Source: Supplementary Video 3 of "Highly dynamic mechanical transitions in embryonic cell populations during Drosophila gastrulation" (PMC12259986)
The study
The authors use line-scan Brillouin microscopy, coupled to a light-sheet fluorescence microscope, to map material properties of cell populations in living Drosophila embryos during gastrulation.

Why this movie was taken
It covers the mesoderm, in an untreated embryo, from stage 5b to early stage 8. It is a cross-sectional view (re-sliced volume, two consecutive slices averaged) with the ventral side at the top. Top panel: membranes (CaaX-eGFP, inverted grayscale, so signal is dark); the yellow area marks the mesoderm cells used for quantification, hand-drawn at each time point. Middle panel: nuclei (H2Av-mRFP, inverted grayscale). Bottom panel: Brillouin shift, colour bar 4.98 to 5.22 GHz (dark purple low, yellow high), used as a proxy for the longitudinal modulus, a measure of stiffness. The printed clock runs from -4.23 to 46.55 min, about 2.1 min per frame over 25 frames. The blue scale bar is probably 50 µm, as in the matching figure. Membrane signal deep in the embryo is scattered.

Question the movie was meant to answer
Does the Brillouin shift of the mesoderm change during gastrulation, and if so when and where?

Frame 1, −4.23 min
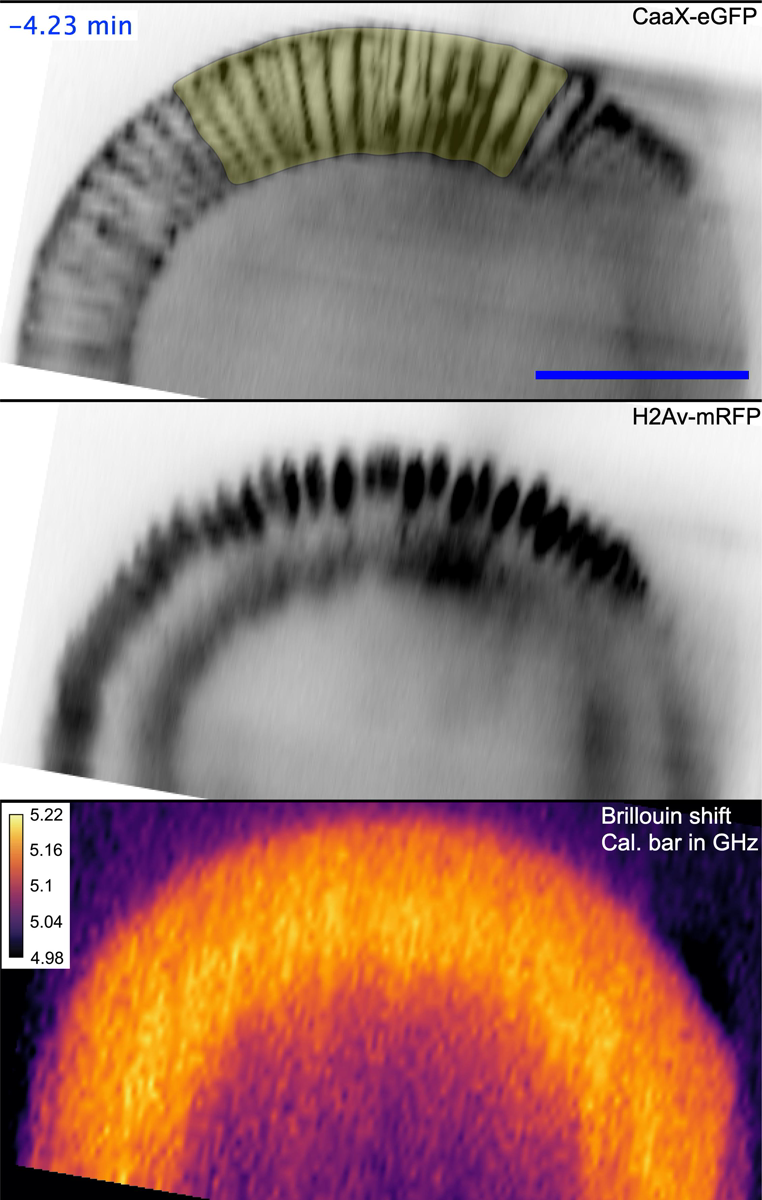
The ventral wall of the embryo is still a smooth, single-layered epithelium of tall cells around the yolk, poised just before gastrulation. During cellularization, membranes grow inward between the nuclei of the syncytial blastoderm. From other work, Twist and Snail then specify the ventral cells as mesoderm and, through Fog and Rho signalling, recruit medial-apical actomyosin. Its pulling constricts the apices, the cells lengthen and then shorten, and the sheet folds inward as the ventral furrow. The experiment asks whether these cells' longitudinal modulus changes as they do this, read through the Brillouin shift.

Here CaaX-eGFP outlines straight, parallel lateral membranes running nearly the full depth of the marked mesoderm, so cellularization is probably at or near completion. H2Av-mRFP shows elongated nuclei aligned just beneath the apical surface; they have not moved basally, and no groove has formed. The inner H2Av band, near the cell bases, may be histone stored on lipid droplets, or yolk-associated signal.

The cell layer has a higher Brillouin shift than the yolk, highest in a band basal to the nuclei. That band continues from the ventral cells into the flanks, so the mesoderm is not yet mechanically distinct. The shift can also reflect density and refractive index, so stiffness is an inference.

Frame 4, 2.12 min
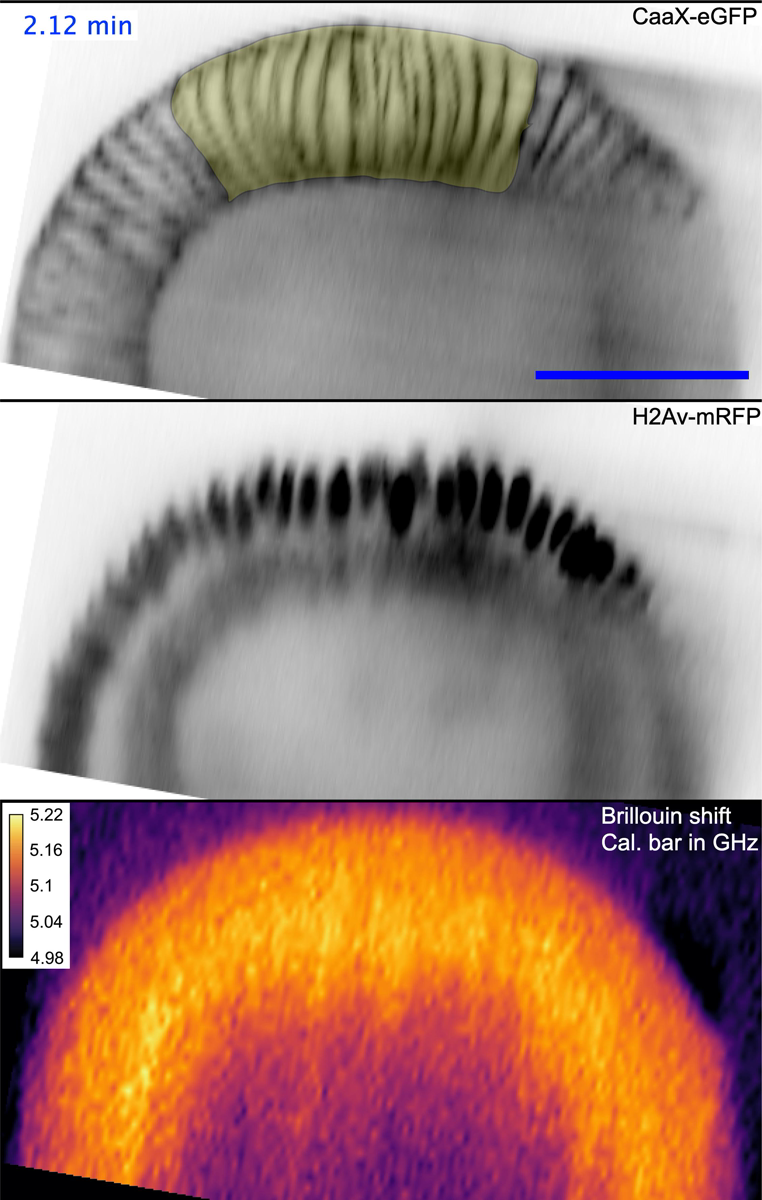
The ventral cells are getting taller and probably starting to constrict their apices, though they have not folded. CaaX-eGFP shows the marked mesoderm deepening by roughly a fifth, its apical span narrowing slightly while its basal span does not. Myosin pulling on the apices would do this, since near-constant volume pushes cytoplasm basally, but myosin is not imaged here. The flank cells deepen as well, so part of the growth is probably the last basal advance of cellularization.

H2Av-mRFP nuclei on one side draw closer to the midline and stand more upright, as if pulled ventrally. Near the midline one nucleus sits slightly deeper than its neighbours, a possible first sign of basal displacement; the rest remain apical.

The high-Brillouin-shift band under the nuclei looks broader and perhaps slightly higher ventrally, but this is close to frame-to-frame noise. It still runs into the flanks, so no clear mesoderm-specific stiffening precedes this shape change.

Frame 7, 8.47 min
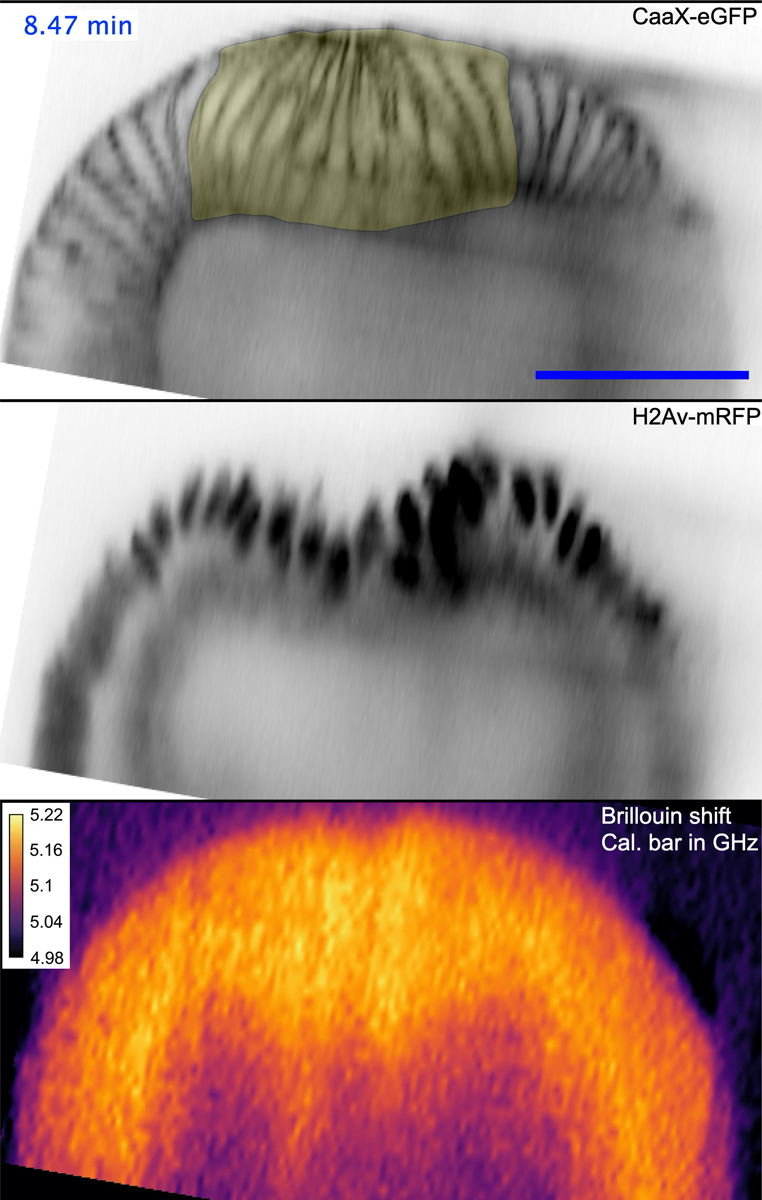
The mesoderm has entered apical constriction, and its midline cells are becoming wedges. CaaX-eGFP membranes that ran parallel now fan out from a pinched apical cluster. The apical span has shrunk by about a fifth, while the cells have deepened by roughly a third at the midline and their bases bulge into the yolk. The outer surface has flattened, with at most a shallow dent, so shape change precedes deep folding.

Midline nuclei sink progressively, forming a clear V by 6.35 min and deepening afterwards, which supports the earlier hint of basal displacement. Probably, apical contraction drives cytoplasm basally and carries the nuclei along.

The Brillouin shift now rises at the midline, mainly in the apical half of the cells (about 12 MHz), while the deeper half hardly changes. About half of the highest values lie in the nucleus-free cytoplasm opening between the constricted apices and the sunken nuclei, so this is not just the old subnuclear band moved inward. It is the first convincing mesoderm-centred increase, and it accompanies constriction. Actomyosin tension, reorganised microtubules or cytoplasmic crowding could each contribute; these frames cannot separate them.

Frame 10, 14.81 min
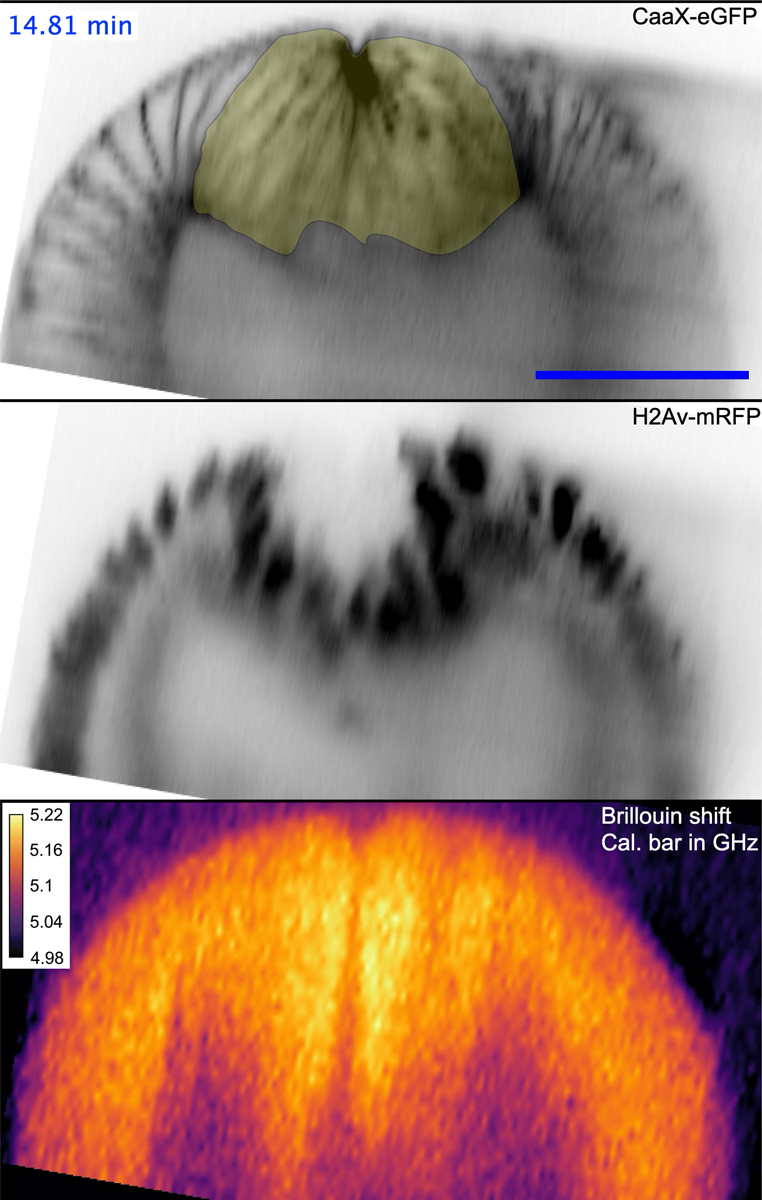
The mesoderm has moved from constricting its apices to folding, and the ventral furrow is opening. CaaX-eGFP membranes converge more tightly at 10.58 min, then a midline notch appears by 12.70 min and deepens. Neighbouring flank cells tilt and fan toward it, probably pulled by tension from the contracting mesoderm. The marked region's apical side narrows while its basal width barely changes, completing the wedge.

H2Av-mRFP nuclei sink steadily from a shallow V to a deep basin, far deeper than the notch itself, so they are travelling within cells as well as with the sheet. The midline nuclei now reach the drawn basal edge, so its indentation there may reflect scattered membrane signal rather than shortening cells.

The Brillouin shift keeps rising beside the midline, in two columns, while the flanks do not rise. Around two thirds of the highest values now lie in the enlarging nucleus-free cytoplasm between the constricted apices and the sunken nuclei, and the rest run down through the nuclear row. Stiffening thus probably accompanies folding and involves the cell body beneath the apices, not only the apical cortex. The low-shift cleft runs well below the visible notch, and the columns extend slightly past the mesoderm into the yolk, so optical distortion beneath the groove may contribute.

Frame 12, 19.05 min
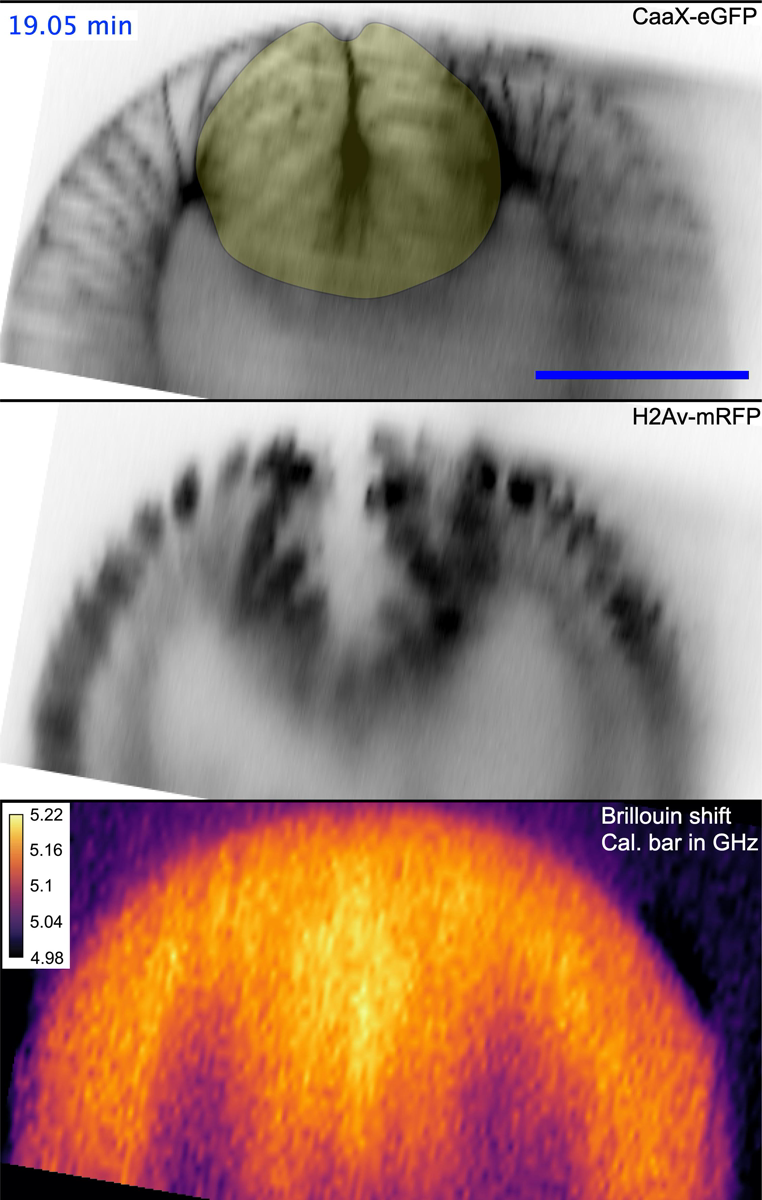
The mesoderm is now invaginating rapidly: its constricted apices are being carried inward as the two sides of the furrow close together. The dense CaaX-eGFP cluster of apical membrane sinks roughly 20 µm, about half of it by 16.93 min, leaving a narrow midline seam where opposing surfaces meet. Lateral membranes swing from a vertical fan towards sideways, and the two walls of H2Av-mRFP nuclei approach each other, so the basin becomes a narrow U.

The marked mesoderm rounds and bulges into the yolk. Its apices sink further than its drawn basal edge, suggesting that midline cells are shortening, though that edge is blurred. In other work, lateral membranes lengthen and then shorten as the furrow forms (PMC11586522), and this shortening is thought to help drive internalisation.

The Brillouin shift peaks at 16.93 min, when the two columns flank the midline inside the nucleus-free basin, and has begun to fall by 19.05 min as they merge into one midline zone around the buried apices. That zone moves away from the surface, so stiffening probably travels with the folding cells here. It starts to decline while invagination is still under way. The cleft disappears as the surface notch shallows, consistent with an optical contribution to it.

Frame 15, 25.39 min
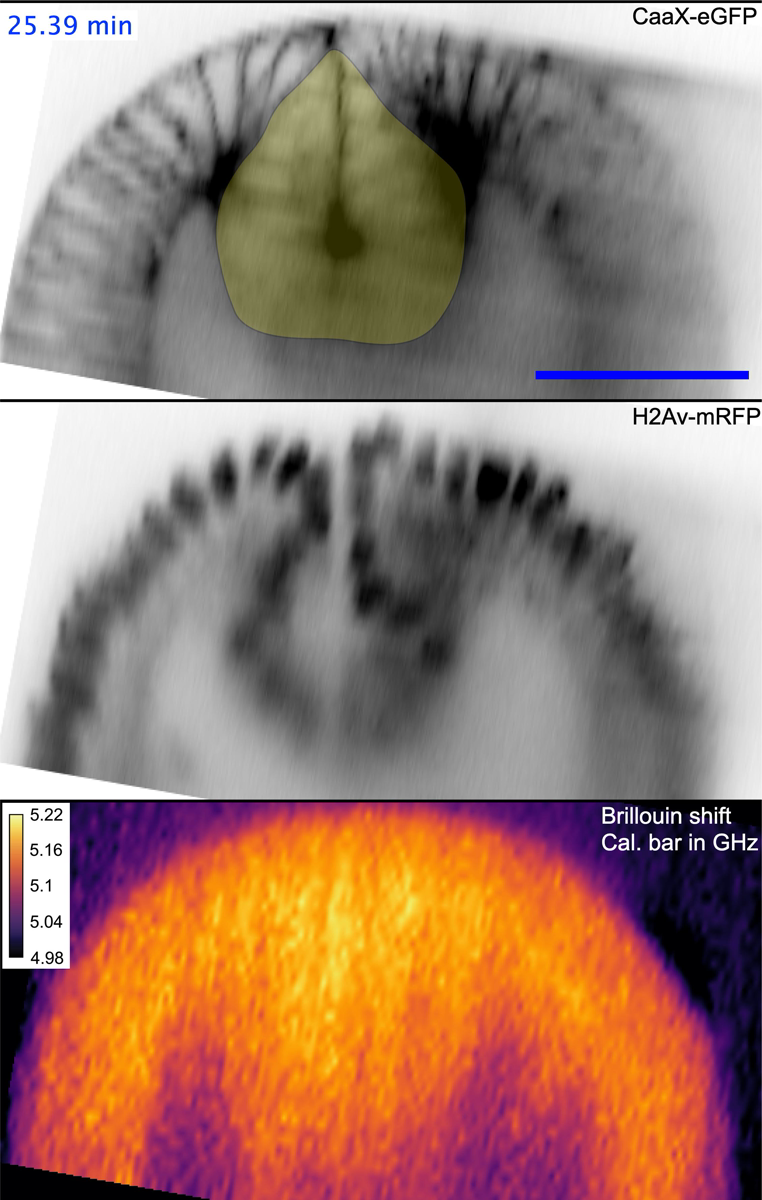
The mesoderm has closed its furrow into a buried epithelial bulb, as the flanking ectoderm converges over it. The CaaX-eGFP-rich apical cluster sinks another 17 µm or so, nearly all before 23.28 min, then slows and compacts. The drawn basal edge descends only about 10 µm, which supports midline cell shortening. The surface notch is gone by 21.16 min, leaving a seam with neighbouring ectodermal cells fanned toward it.

H2Av-mRFP nuclei from the two sides nearly meet at the neck, while deeper nuclei curve around a cleared centre. That centre contains the apical cluster, so it is probably nucleus-free apical cytoplasm rather than a large lumen.

The Brillouin shift falls, and the mesoderm's average is back at its pre-furrow level by 25.39 min. The loss is mainly in the deep half of the bulb; the highest values stay around the neck and upper seam, drawing back toward the surface as the apices sink, so the high shift no longer follows the apices. Part of it now lies in adjoining ectoderm. The mesoderm may be softening as its cells shorten and their cytoskeleton reorganises, although signal loss with depth could contribute.

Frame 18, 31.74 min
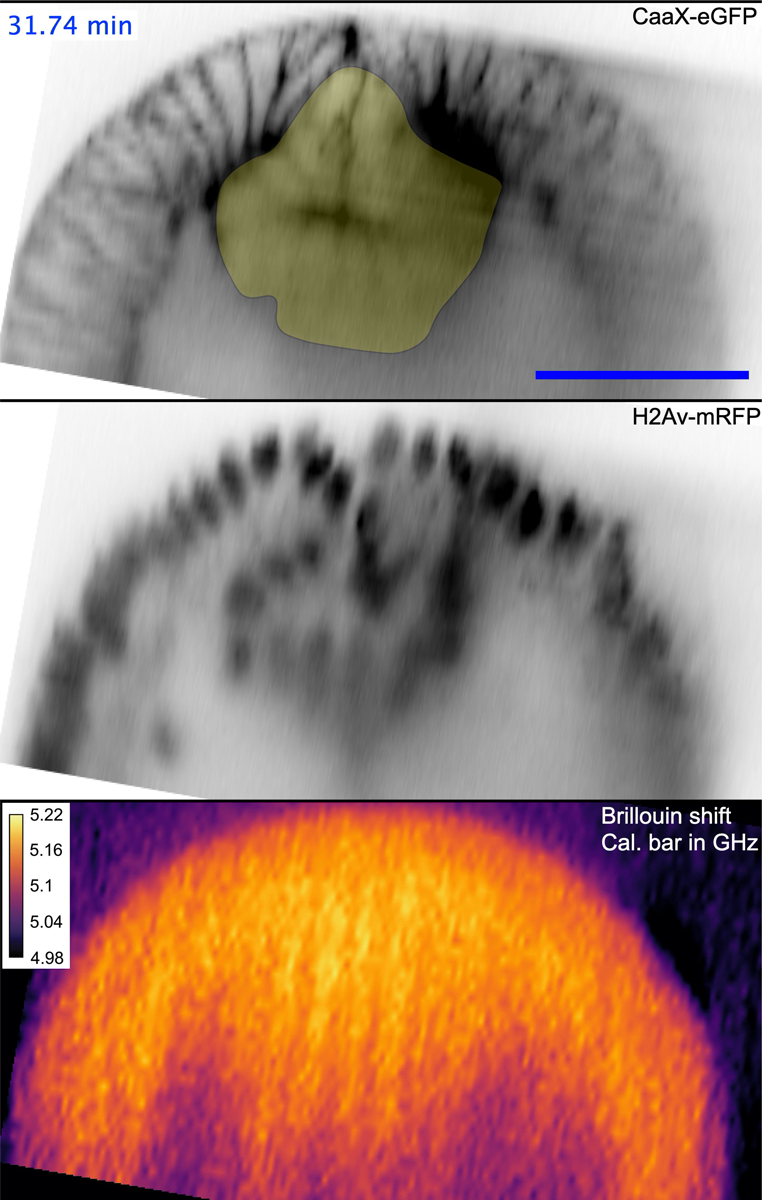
The mesoderm has finished folding and its bulb is beginning to collapse against the ectoderm. The compact CaaX-eGFP apical cluster spreads into a thin horizontal bar, mostly after 29.63 min, and rises about 5 µm. It probably reflects loosening of the constricted apices as the bulb flattens. The mesoderm also widens beneath the ectoderm, though its deep edge is uncertain.

H2Av-mRFP nuclei lose their closed ring: one upper wall folds down into a nearly horizontal row, while the nuclei-free neck narrows. Ectodermal nuclei from the two sides approach at the midline, and membrane accumulates at the surface where they meet, suggesting the ectoderm is sealing. In other work, FGF-dependent mesoderm spreading and epithelial–mesenchymal transition follow; individual cell detachment is not visible here.

The Brillouin shift changes little overall, with a further small drop confined largely to the deep half of the mesoderm and a diffuse maximum left near the neck. Most of the decline therefore came before the bulb began to collapse, which ties the transient stiffening to folding. Depth and increasing overlap with ectoderm complicate this last drop and the remaining maximum.

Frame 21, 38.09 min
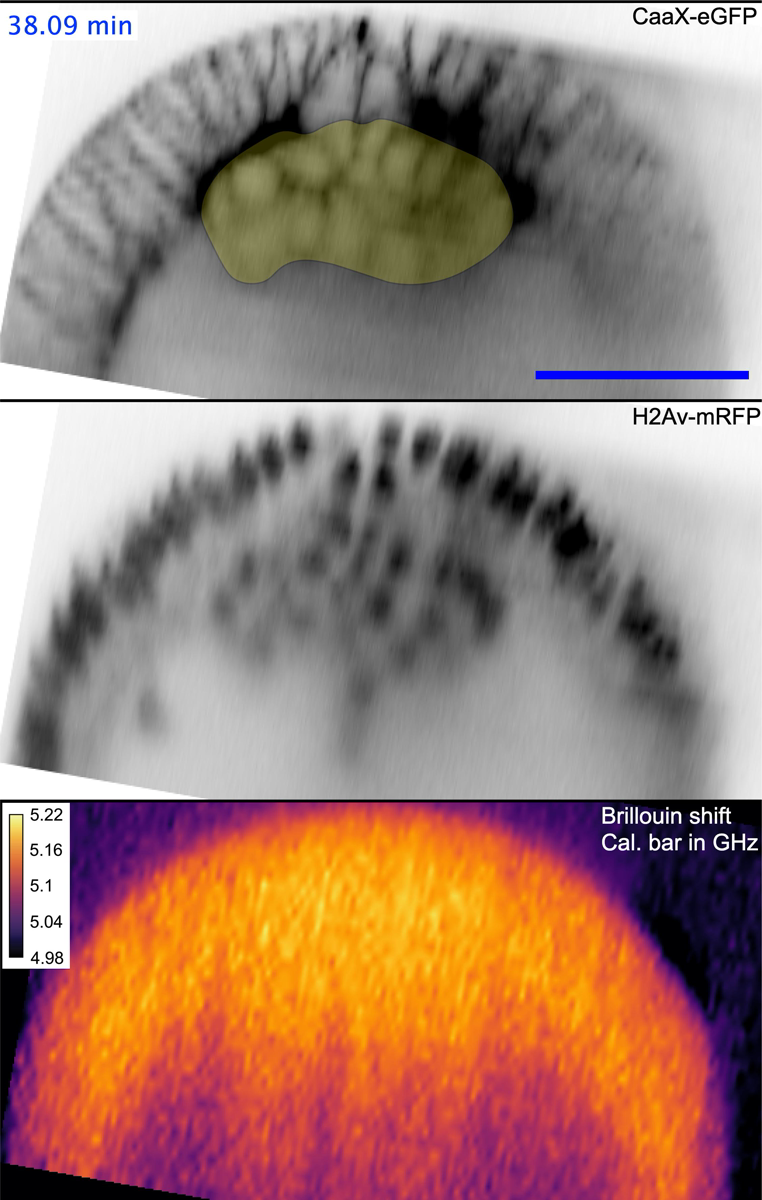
The mesoderm is giving up its epithelial bulb and becoming a flattened mass of cells against the ectoderm. Its marked depth falls from about 65 to 40 µm while its width grows only about 10%. The deep edge rises early, and the neck is last to leave the midline. The shrinking area may reflect cells moving along the embryo's length or uncertain outlining: two large pale cells at the midline lie just above the outline, and could be late mesoderm or midline ectoderm.

The CaaX-eGFP apical bar fades by 33.86 min and breaks up by 35.97 min, leaving rounded cell outlines. H2Av-mRFP nuclei lose their rows and become scattered through the mass. This fits loss of apical–basal order in an epithelial–mesenchymal transition, although detachment is not resolved. The rounding may also precede mitosis, which follows in the mesoderm in other work; no division figures are clear here. Ectodermal cells now meet along a midline seam.

The mesoderm shows no renewed midline stiffening. By 38.09 min roughly three quarters of the highest Brillouin shifts near the midline lie outside the marked mesoderm, mostly in the ventral ectoderm above it, so the remaining maximum no longer reports mesoderm alone.

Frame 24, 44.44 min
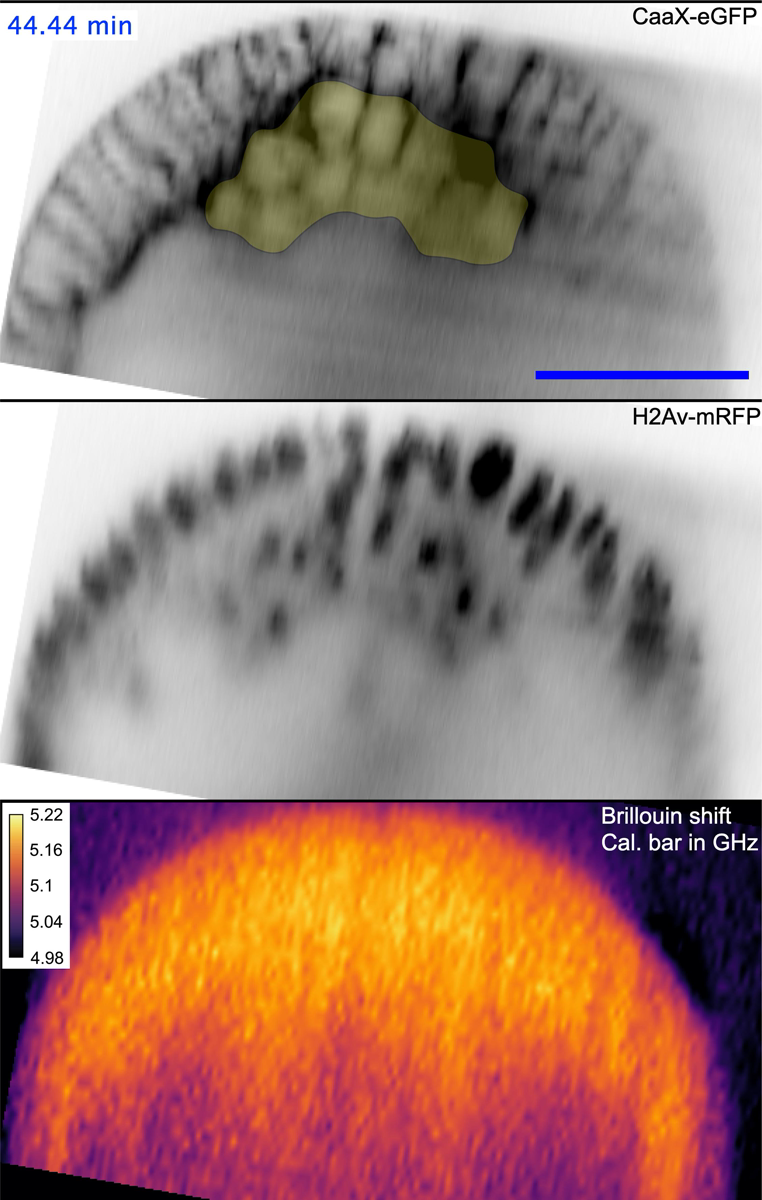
The mesoderm is fitting itself more closely against the ectoderm, with its midline cells shifting toward the surface while its overall width stays at about 75 µm. Its deep face hollows at the midline by 40.21 min, leaving two lateral lobes, and its upper edge reaches nearer the surface from 42.32 min. Some of that last step is re-outlining, since a pale rounded midline cell was already present just above the earlier outline. So this is close packing rather than clear lateral spreading.

CaaX-eGFP outlines larger, rounder mesoderm cells, and compact, intense H2Av-mRFP bodies appear among fainter nuclei: one bar-like body at 40.21 min, then several at 42.32 and 44.44 min. Condensed chromatin in rounding cells would fit entry into mitosis, strengthening the earlier suggestion, but I see no clear anaphase. Germband extension probably also carries different cells through this section.

The Brillouin shift maximum stays broad, and its deep margin retreats toward the surface with the mesoderm. Rounding thus brings no clear restiffening.

